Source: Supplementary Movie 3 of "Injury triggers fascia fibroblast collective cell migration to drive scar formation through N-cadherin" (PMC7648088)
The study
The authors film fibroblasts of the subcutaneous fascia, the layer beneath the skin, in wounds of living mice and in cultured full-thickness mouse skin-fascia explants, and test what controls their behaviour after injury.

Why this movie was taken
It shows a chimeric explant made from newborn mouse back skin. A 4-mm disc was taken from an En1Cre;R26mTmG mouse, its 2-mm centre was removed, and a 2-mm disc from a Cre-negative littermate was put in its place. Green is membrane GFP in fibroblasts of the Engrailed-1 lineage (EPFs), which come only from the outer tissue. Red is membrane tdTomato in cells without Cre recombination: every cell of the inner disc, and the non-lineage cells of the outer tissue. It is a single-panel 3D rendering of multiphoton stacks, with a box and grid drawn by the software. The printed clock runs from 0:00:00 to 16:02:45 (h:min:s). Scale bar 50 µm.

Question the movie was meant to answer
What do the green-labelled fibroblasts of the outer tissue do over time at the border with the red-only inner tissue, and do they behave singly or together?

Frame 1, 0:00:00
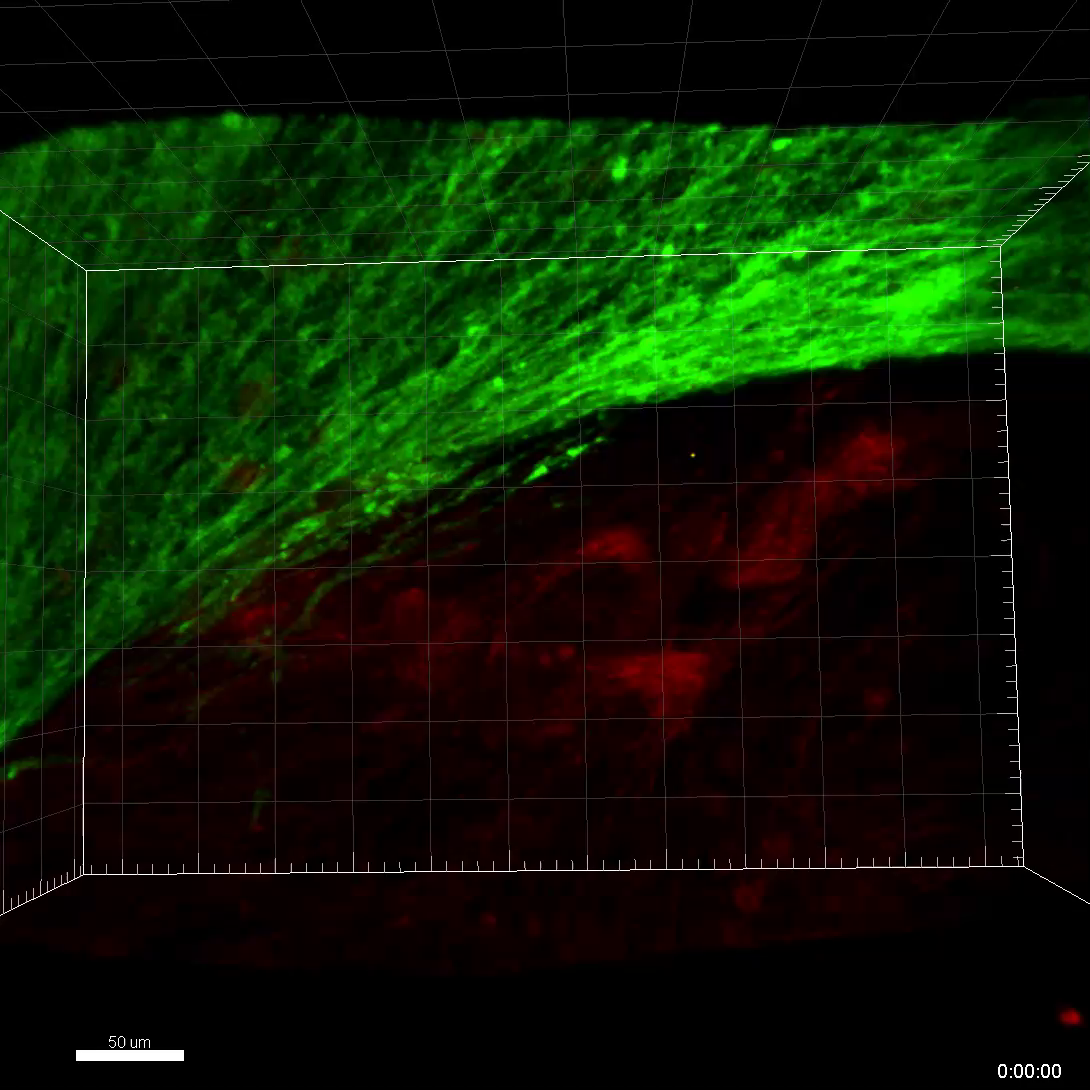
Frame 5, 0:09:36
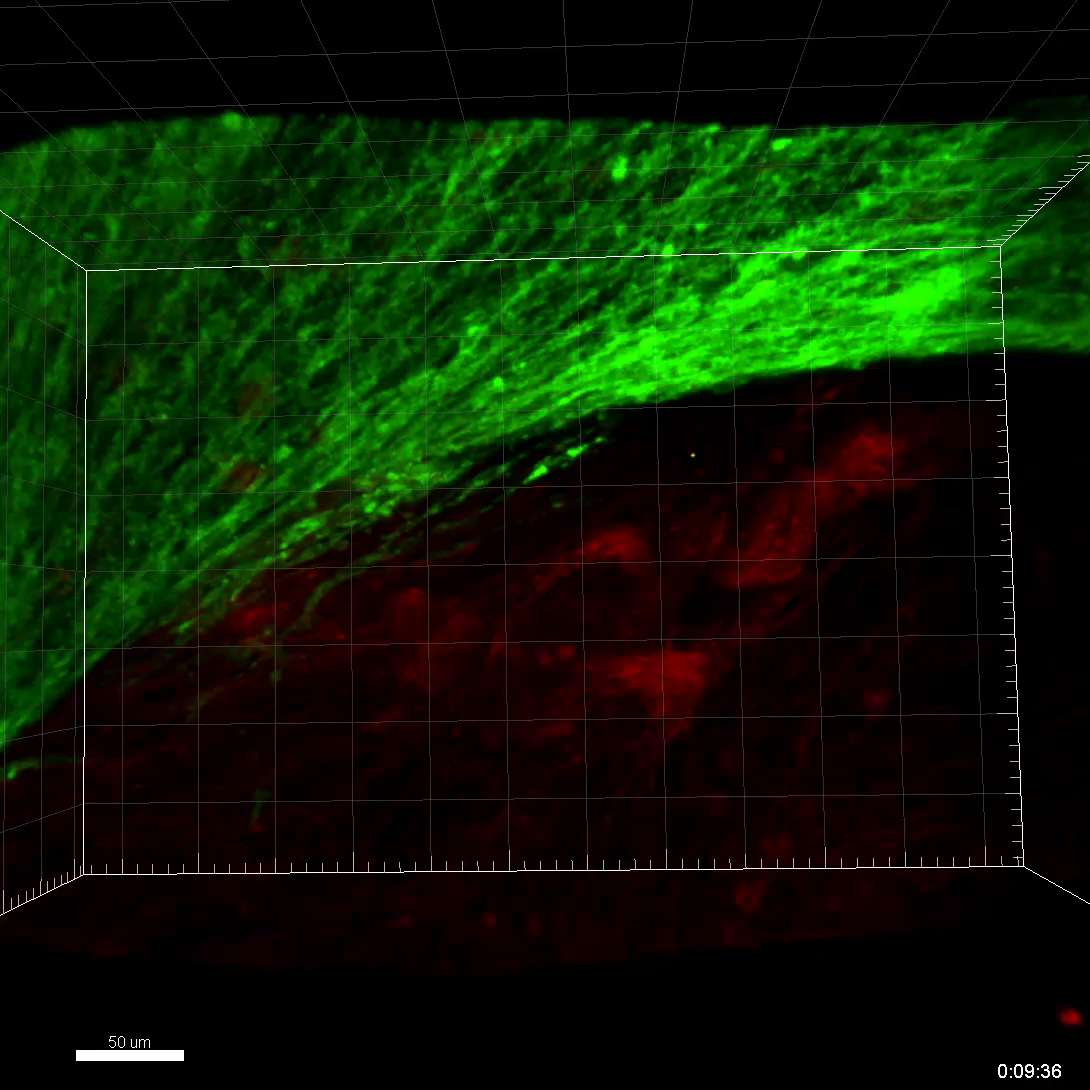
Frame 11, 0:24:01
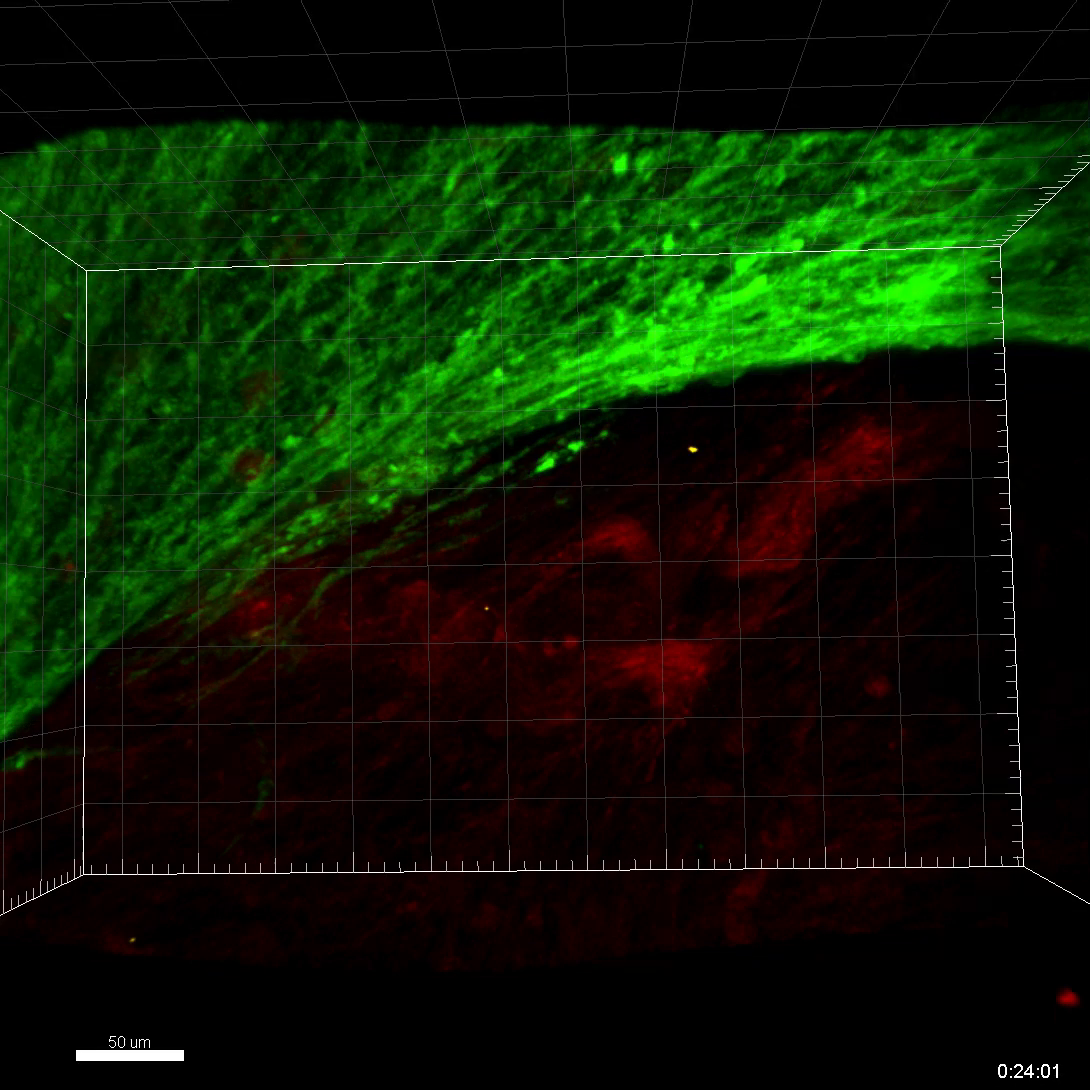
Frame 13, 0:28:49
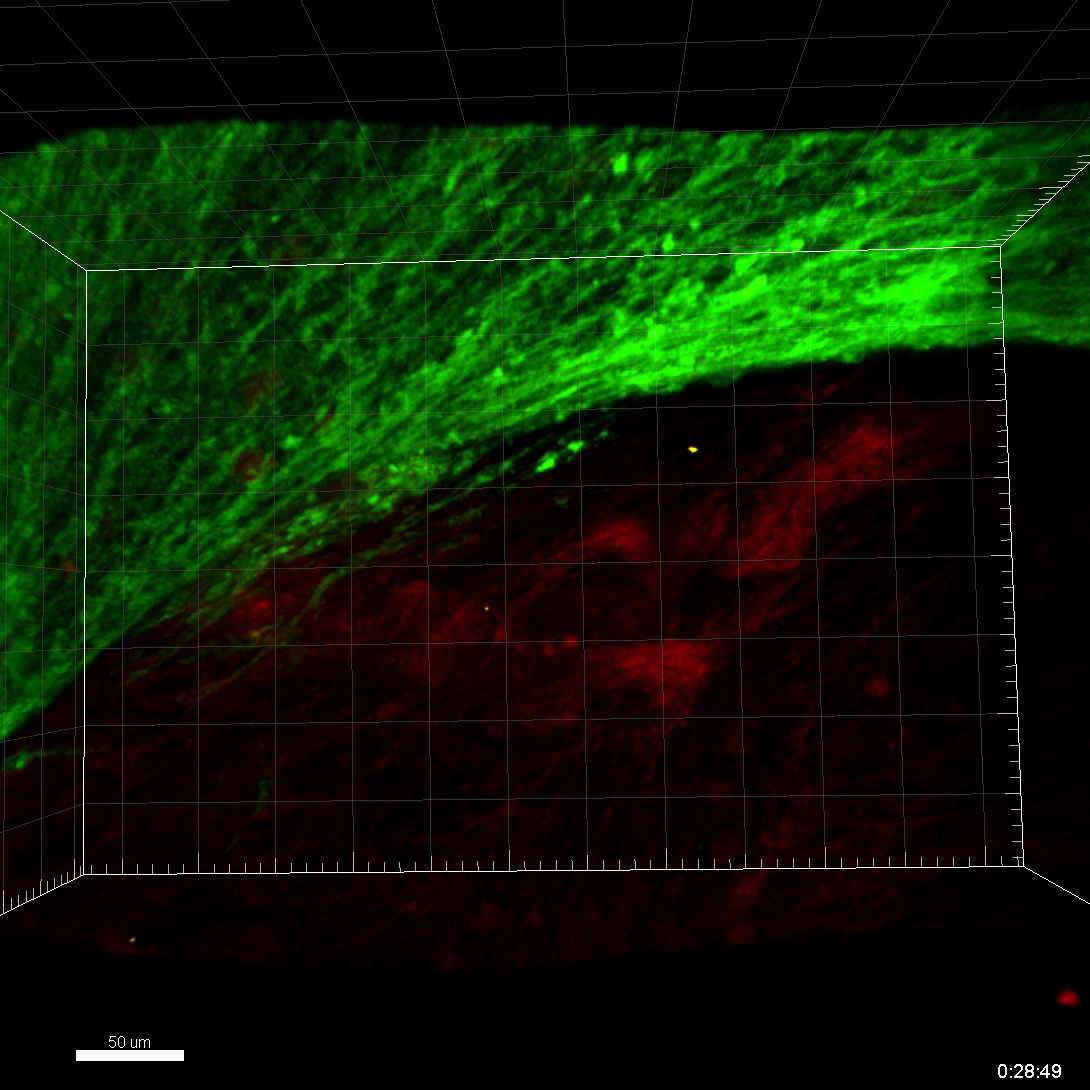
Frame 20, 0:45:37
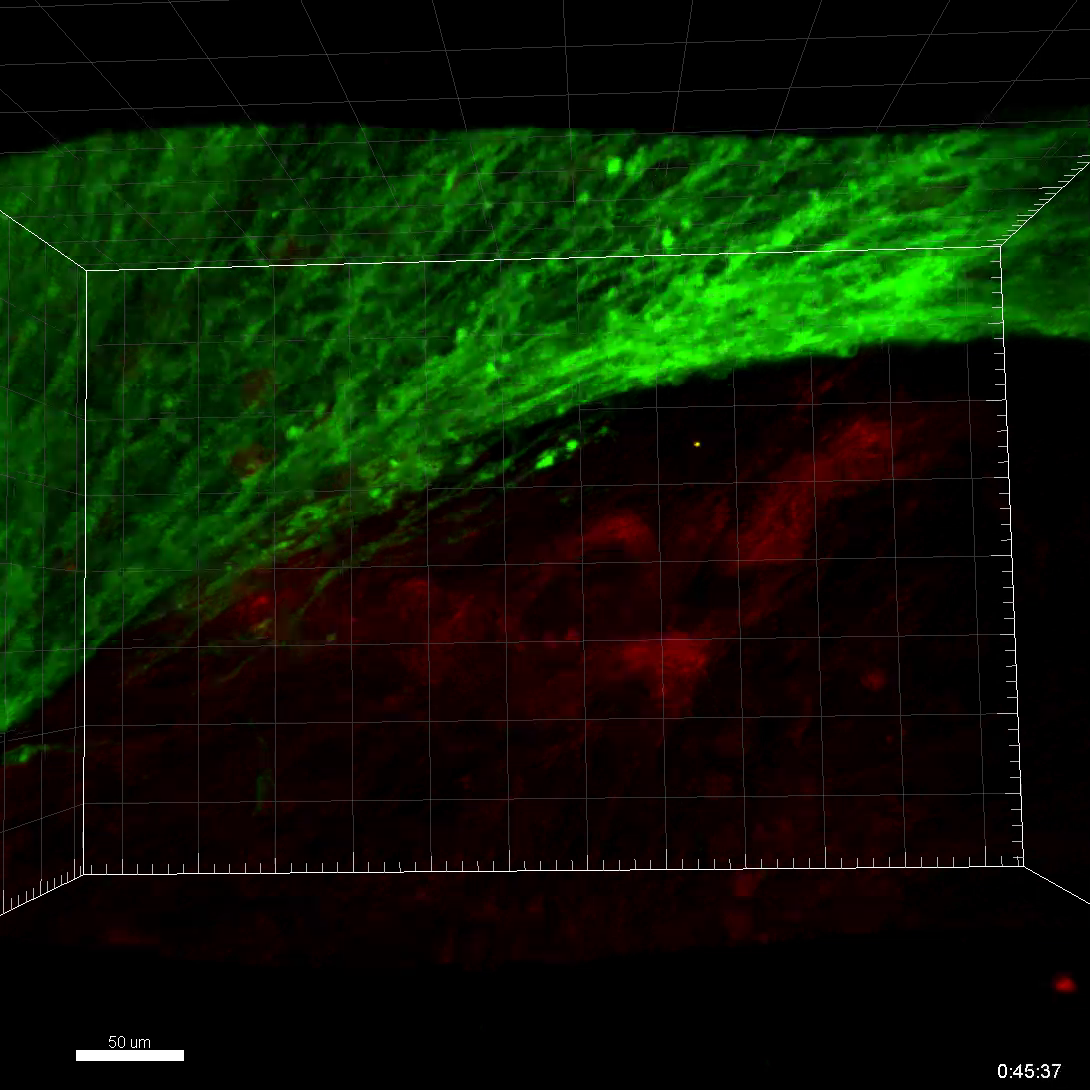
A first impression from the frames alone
A faint tdTomato-positive strand seems to lie in the gap where the first EPF protrusion later emerges. Seen: a very dim tdTomato-positive streak seems to lie between rim and inner disc in the first two hours, before any EPF process there. The small GFP-positive body at 1:52 and the tuft at 3:02–5:56 appear next to it, and tdTomato-positive strands run beside the tuft up to its tip. Inference: a GFP-negative cell, vessel or tissue bridge may set the first crossing site, by contact guidance or as a leader of another cell type. EPF-to-EPF coordination alone would not predict this. The strand could belong to either tissue, because non-lineage outer cells also carry tdTomato.

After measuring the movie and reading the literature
First invading fibroblasts appear beside existing red strand
In one grafted skin explant, the first green fibroblasts to cross came out beside a dim red strand that was already there, but this held for only one of six early crossing points, so it may well be chance.

The question is whether something red was already waiting where the green scar-forming fibroblasts (EPFs) first crossed into the grafted red tissue. At the first crossing, yes; as a rule, no. Of six early emergence sites along the rim, one had clearly raised red beforehand, no more than expected when the red profile is shifted at random. The optical sections, markers and perturbation needed to show contact or guidance are not available.

The strand itself is real. It lies just off the rim from the first time points, at 19-22 grey levels with essentially no green, against 2-6 in patches on either side, and its texture repeats between separate images (mean r 0.87). Bleed-through and compression cannot explain it before frame 48. The first green body appears at about 1:52 beside it, and the tuft then grows alongside.

Two points change its meaning. The black 'gap' is partly a display effect: the paper's own still of this movie, with brighter red, shows red tissue across much of it and puts the border at the green rim, and weak red is measurable in much of the gap in the movie. And for the first three hours the strand drifts with the bright inner band to within a few pixels, so a leader cell crawling ahead is unlikely in that period. Rim tracking was too poor to rule out that it also moves with the rim.

The case for a role at this single site is the exact positional match (p 0.052) and a rank correlation along the rim (rho -0.54, nominal p 0.003) that rests on one broad peak. Against it: five of six sites sit at the 6th to 66th percentile of early red; the early-site excess is borderline (p 0.057); and green did not preferentially advance into brighter red during 0-3 h, when crossing began, although a weak preference appears at 3-8 h. Chance is therefore the leading reading, with a local substrate effect possible.

The other opened movies have no graft border and cannot test it. Supplementary Fig. 6d shows the strand beside the tuft at 3 and 6 h without comment; the text passages read do not mention it. Fibroblast entry into gaps along a substrate is established in a collagen model where the cells make their own fibronectin path, and fascia is known to move with embedded vessels, nerves and macrophages. What is left as new is one before-the-event coincidence in one explant: a sound observation, an untested cause, and low priority.

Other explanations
1) Coincidence; the tuft arises from behaviour within the EPF rim. For: 1 of 6 count and null-level tests. Against: exact match at the first site, p 0.052. About 55%; the leading reading.
2) Local substrate or contact effect of the strand at this one site. For: precedence, match; front-advance AUC at 3-8 h 0.695 overall (null maximum 0.627) and 0.568 in the first-tuft sector (null maximum 0.528). Against: same test at 0-3 h, when crossing begins, is null; no other site supports it. About 30%.
3) GFP-negative leader cell followed by EPFs. Against: strand drifts with the inner disc to frame 84-91. For: red lies beside and slightly past the tuft at frames 132-139, but tracking is weak from frame 98 (0.46-0.91). About 5%.
4) Vessel, nerve, macrophage or outer non-lineage tissue acting as bridge. The paper shows all these cell types in explants; no marker in this movie; drift favours the inner disc. About 10%.
5) Bleed-through or compression: excluded before frame 48; after tuft arrival some red inside GFP outlines is bleed-through.
6) Different depth: not excluded; it would make contact impossible and support rival 1.

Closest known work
Nearest opened: PMC7648088 (source): same explant, same tuft; the strand is visible in Supplementary Fig. 6d but not discussed.
PMC4799373 (opened): fibroblasts in a collagen microtissue tow fibronectin into a gap and use it as substrate for entry; N-cadherin knockdown did not impede closure. Same: entry depends on substrate in the gap. Different: fibroblasts make it themselves, NIH-3T3 model, no pre-existing strand.
PMC8396603 (review, opened): fascia moves with embedded vessels, macrophages and nerves alongside collectively migrating EPFs. Different: no claim that such tissue sets the crossing site.
PMC10709656, PMC5491269 (not opened, search results): fibroblast contact guidance in general.
Left as new: only a before-the-event record, at one site, that a GFP-negative strand lay where the first tuft crossed.

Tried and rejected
Event count of emergence sites: against a general rule, 1 of 6, P 0.98. Front-advance test: first-tuft sector 0.589 / 0.568 / 0.395 at 0-3, 3-8, 8-13 h; all 0.653 / 0.695 / 0.494; left 0.288 / 0.758 / 0.494; right 0.856 / 0.501 / 0.395; only 'all' and first-tuft at 3-8 h exceed every shifted null, and left at 0-3 h is below all of them. An earlier, heavier version returned no output. Kymograph could not separate leader from follower after the tuft arrives. Orientation: strand 27 degrees, inner disc 24-39, tuft 26-56; not used as evidence because the same structure-tensor measure gave 1-10 degrees in the rim, where fibres visibly slope more, and the strand's covariance axis gave a conflicting 165 degrees. Rim tracking too poor to compare the strand with rim motion (scores 0.31-0.83), so co-movement with the inner disc was not shown to exclude co-movement with the rim.

